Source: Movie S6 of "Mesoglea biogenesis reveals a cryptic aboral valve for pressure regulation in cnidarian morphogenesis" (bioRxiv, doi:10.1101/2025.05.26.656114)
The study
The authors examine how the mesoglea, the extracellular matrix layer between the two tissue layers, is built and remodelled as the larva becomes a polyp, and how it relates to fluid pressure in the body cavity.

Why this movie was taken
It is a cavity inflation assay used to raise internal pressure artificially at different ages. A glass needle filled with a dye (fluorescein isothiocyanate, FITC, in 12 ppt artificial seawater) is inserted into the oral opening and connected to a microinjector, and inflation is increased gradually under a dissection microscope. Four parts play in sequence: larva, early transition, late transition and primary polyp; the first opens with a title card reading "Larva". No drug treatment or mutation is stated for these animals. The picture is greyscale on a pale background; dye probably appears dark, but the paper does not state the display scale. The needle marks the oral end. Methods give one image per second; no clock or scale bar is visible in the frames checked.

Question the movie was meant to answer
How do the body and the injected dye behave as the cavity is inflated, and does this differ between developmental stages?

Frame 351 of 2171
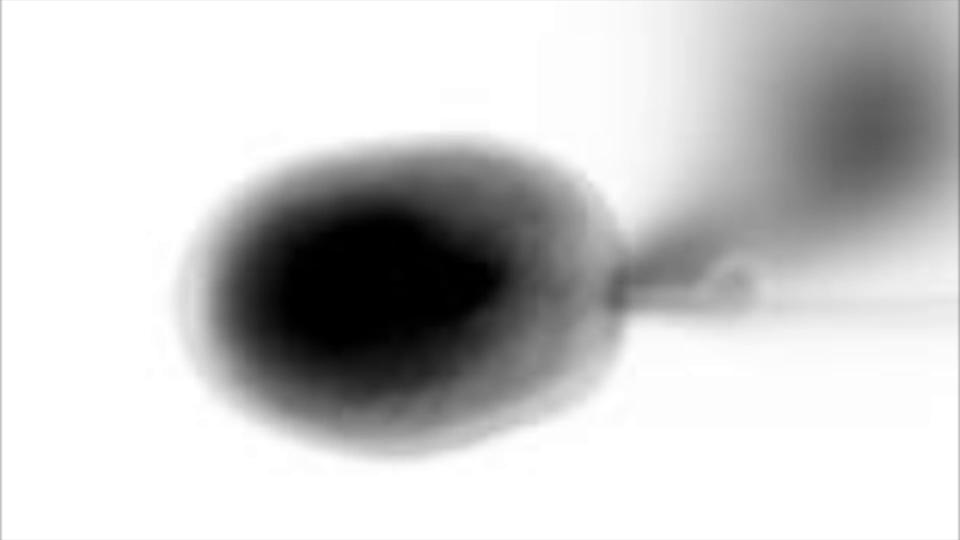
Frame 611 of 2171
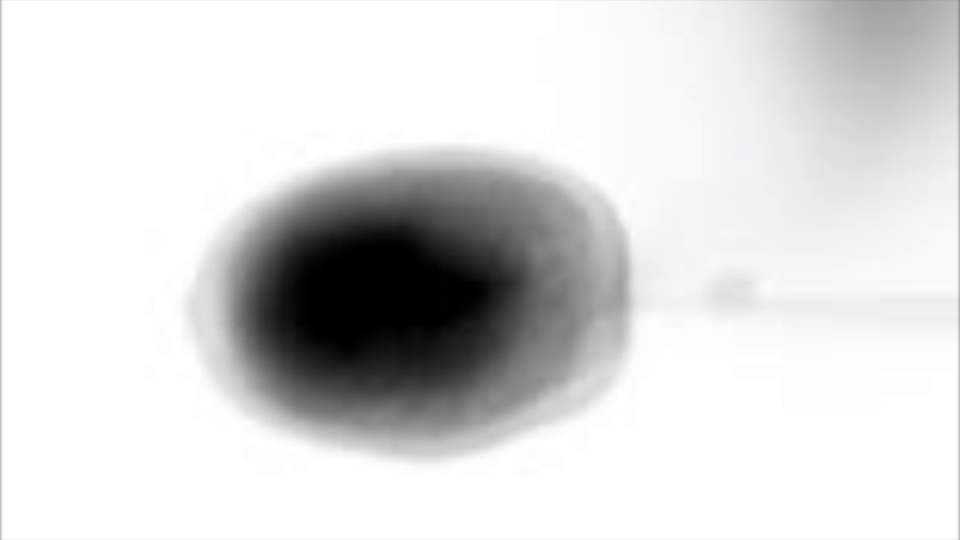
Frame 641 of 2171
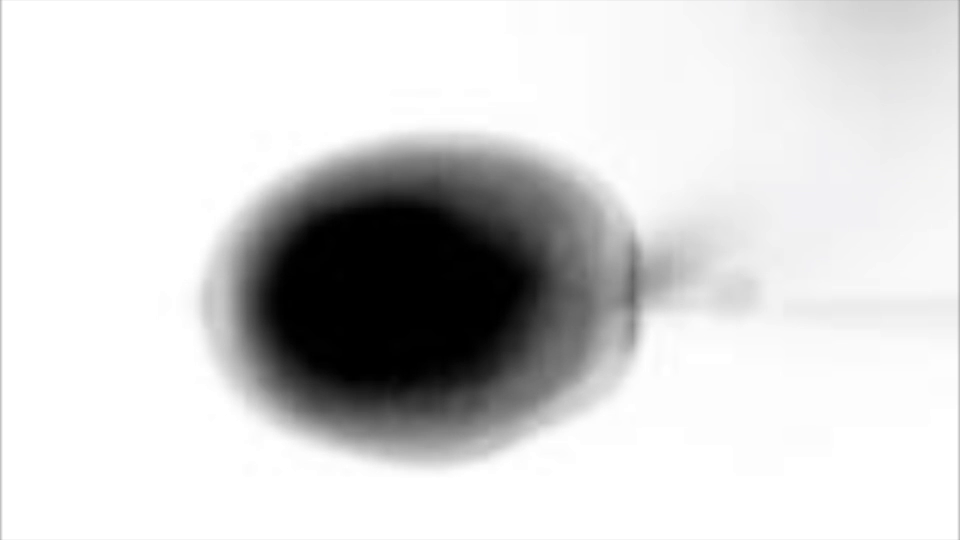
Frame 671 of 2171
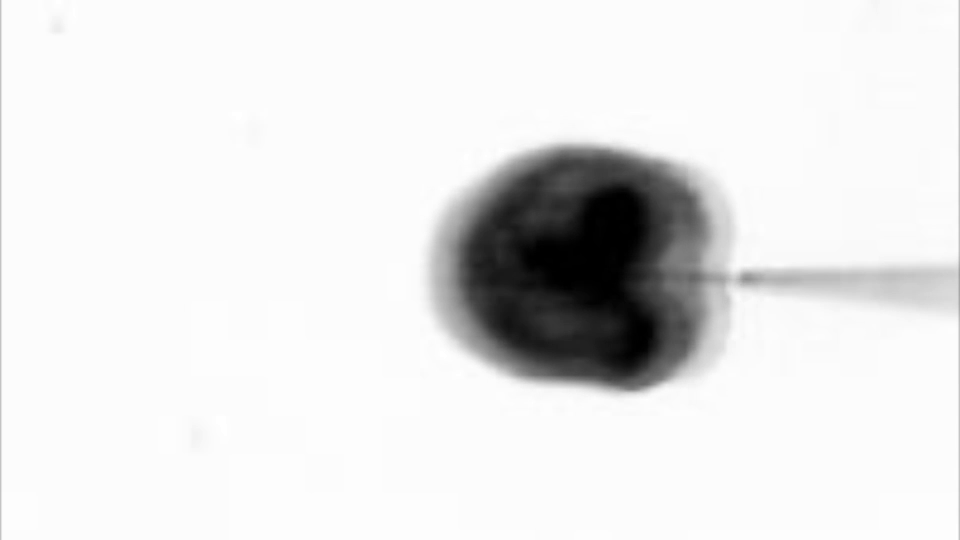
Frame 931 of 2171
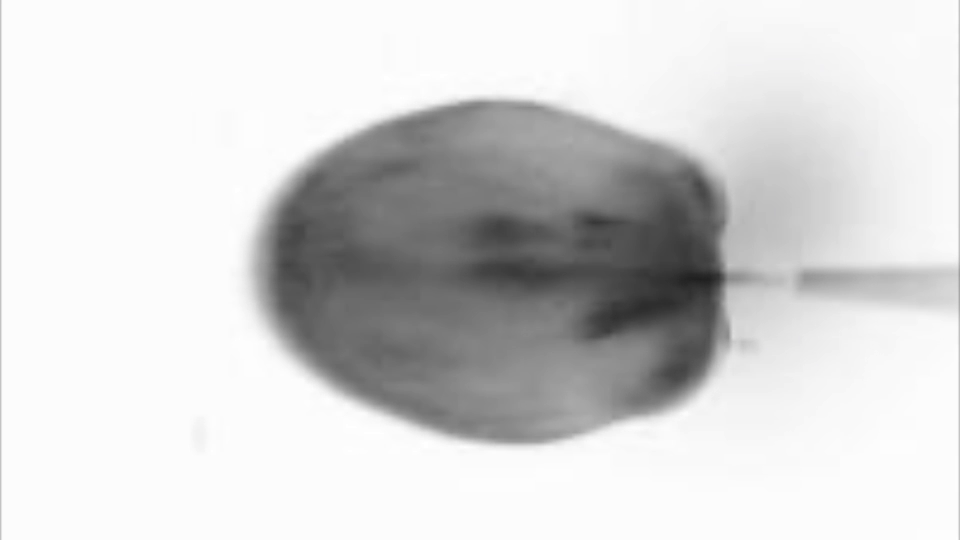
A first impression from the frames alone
The place where pressure is relieved changes from mouth to aboral end across the larva-to-polyp transition. Seen: dye leaves at the needle/mouth in the two younger animals, and beside or at the aboral pole in the two older ones, with no flank jets in any of them. Inference: a weak point or valve probably becomes functional aborally between early and late transition, or the oral seal becomes tighter than the aboral wall. Such an outlet would cap hydrostatic pressure in the body cavity while the mesoglea is being remodelled. Only one animal per stage is shown, and pressure is unknown.

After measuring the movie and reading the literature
Pressure outlet moves from mouth to aboral end
In four over-inflated sea anemones, one per stage, dye escaped at the mouth in the two younger animals and at the opposite end in the two older ones, which the source paper itself reports and plots, with much overlap between stages.

A sea anemone polyp holds its shape with fluid pressure, so where that pressure escapes matters. The first reader saw dye leave by the mouth in two younger inflated animals and at the opposite, aboral end in two older ones.

What cannot be tested comes first. There is one animal per stage, pressure and needle depth are unknown, and no aboral tissue is visible. The movie can show where dye left four animals, not why.

It does show that. In the larva the mouth side darkened by 26.0 grey levels while the aboral side changed by at most 1.2; in the early-transition animal the values were 55.1 and 0.2. In the late-transition animal the first rise lay at 150 degrees from the mouth and reached +64 by frame 1837, with almost nothing at the mouth. The polyp threw a compact blob from its pole in both inflations; the automatic measure failed there, so this rests on viewing. Thus 2 of 2 younger animals leaked orally and 2 of 2 older ones aborally.

Not everything fits a neat valve. The late-transition outlet sat about 25-30 degrees from the aboral tip in projection, which could be rotation, a tear or an immature outlet. That animal was nearly round while leaking (length/width 1.12-1.15), below every aboral point in the paper's plot.

The cause is addressed by the authors' data. Figure 4D has no aboral events below an aspect ratio of about 1.6 and mostly aboral ones above about 3.2, but wide overlap between, so the change is one of probability. Seven of 9 siblings but 1 of 9 FGFRb mutants leaked aborally, and the movie of that mutant ends in an oral leak. Because mutants lose both the matrix thinning and the muscle ring, those two causes are not separated. Animals without any needle also leak aborally. A tighter oral seal may contribute, as the authors propose.

The further idea, that this outlet limits pressure while the matrix is remodelled, is untested. Uninjected control animals began leaking only at an aspect ratio of about 4, late in elongation, which counts against an important earlier role.

The finding is not new. The preprint states that larvae release by the mouth, transitional animals by either end and elongated polyps mainly aborally, and credits maturing muscle rings. The published version, PMC13089338, repeats this and adds apical tuft loss and adult valves. Only the off-centre outlet in one animal is left over, too little for a claim.

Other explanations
1. Tighter oral seal in older animals: about 50% as a contributor, under 10% as sole cause. For: the authors propose pharynx closure under pressure. Against as sole cause: the FGFRb mutant with tentacles leaks orally and the aboral pole has its own structure. Not tested directly.
2. Needle depth, fit or flow rate: about 10% as main cause of the four outcomes shown. For: one animal per stage, not controlled in the movie. Against: many animals in Fig. 4D, the genotype contrast, aboral leak without a needle.
3. General weakening of the matrix, not a muscle valve: about 20%. For: BPY-treated animals, with less collagen, leak aborally early (aspect ratio about 1.7 by eye, n = 10), and FGFRb mutants lack both Collagen IV depletion and the muscle ring, so these are not separated. Against: rings with open and closed shapes.
4. Off-pole tear in the late-transition animal: about 20% for that 1 animal. For: 25-30 degrees off the tip, slow growth over frames 1669-1837. Against: projection and possible rotation.
5. Display or editing artefact: under 3%; plumes move and grow continuously.

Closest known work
PMC13089338 (opened), the published version in Science Advances 2026: same assay, same oral-to-aboral shift, nearly the same words. It adds apical tuft loss with a temporary epidermal gap before the ring forms, a pressure-sensitive valve in adults, and solid waste leaving only by the mouth. Its figures could not be viewed. Left as new: nothing established; only the off-pole position of 1 late-transition outlet was not found in the text read. PMC5322752 (not opened, abstract): Exaiptasia may use cavity pressure to eject acontia; different outlet. PMC8664257 (not opened, abstract): osmotic inflation cycles in Hydra spheroids; no shift of outlet with stage.

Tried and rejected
Fixed strips beside the body failed once plumes joined the mask. The first ring script stopped with an error at the late part and was rerun with stage-specific thresholds. Ring peaks for the polyp pointed to 0-30 degrees (first fill, tentacles and a faint oral end outside the mask) or 135-165 degrees (second fill, residual old cloud; the mask later joins the blob); these disagree with an aboral pole outlet, so the polyp call rests on direct viewing. A late-stage mask at frame 1401 gave 180 degrees before any leak, which is a blurred body edge and why changes from frame 1645 were used. Opening pressure cannot be recovered. Searches found no independent earlier report of the stage shift.

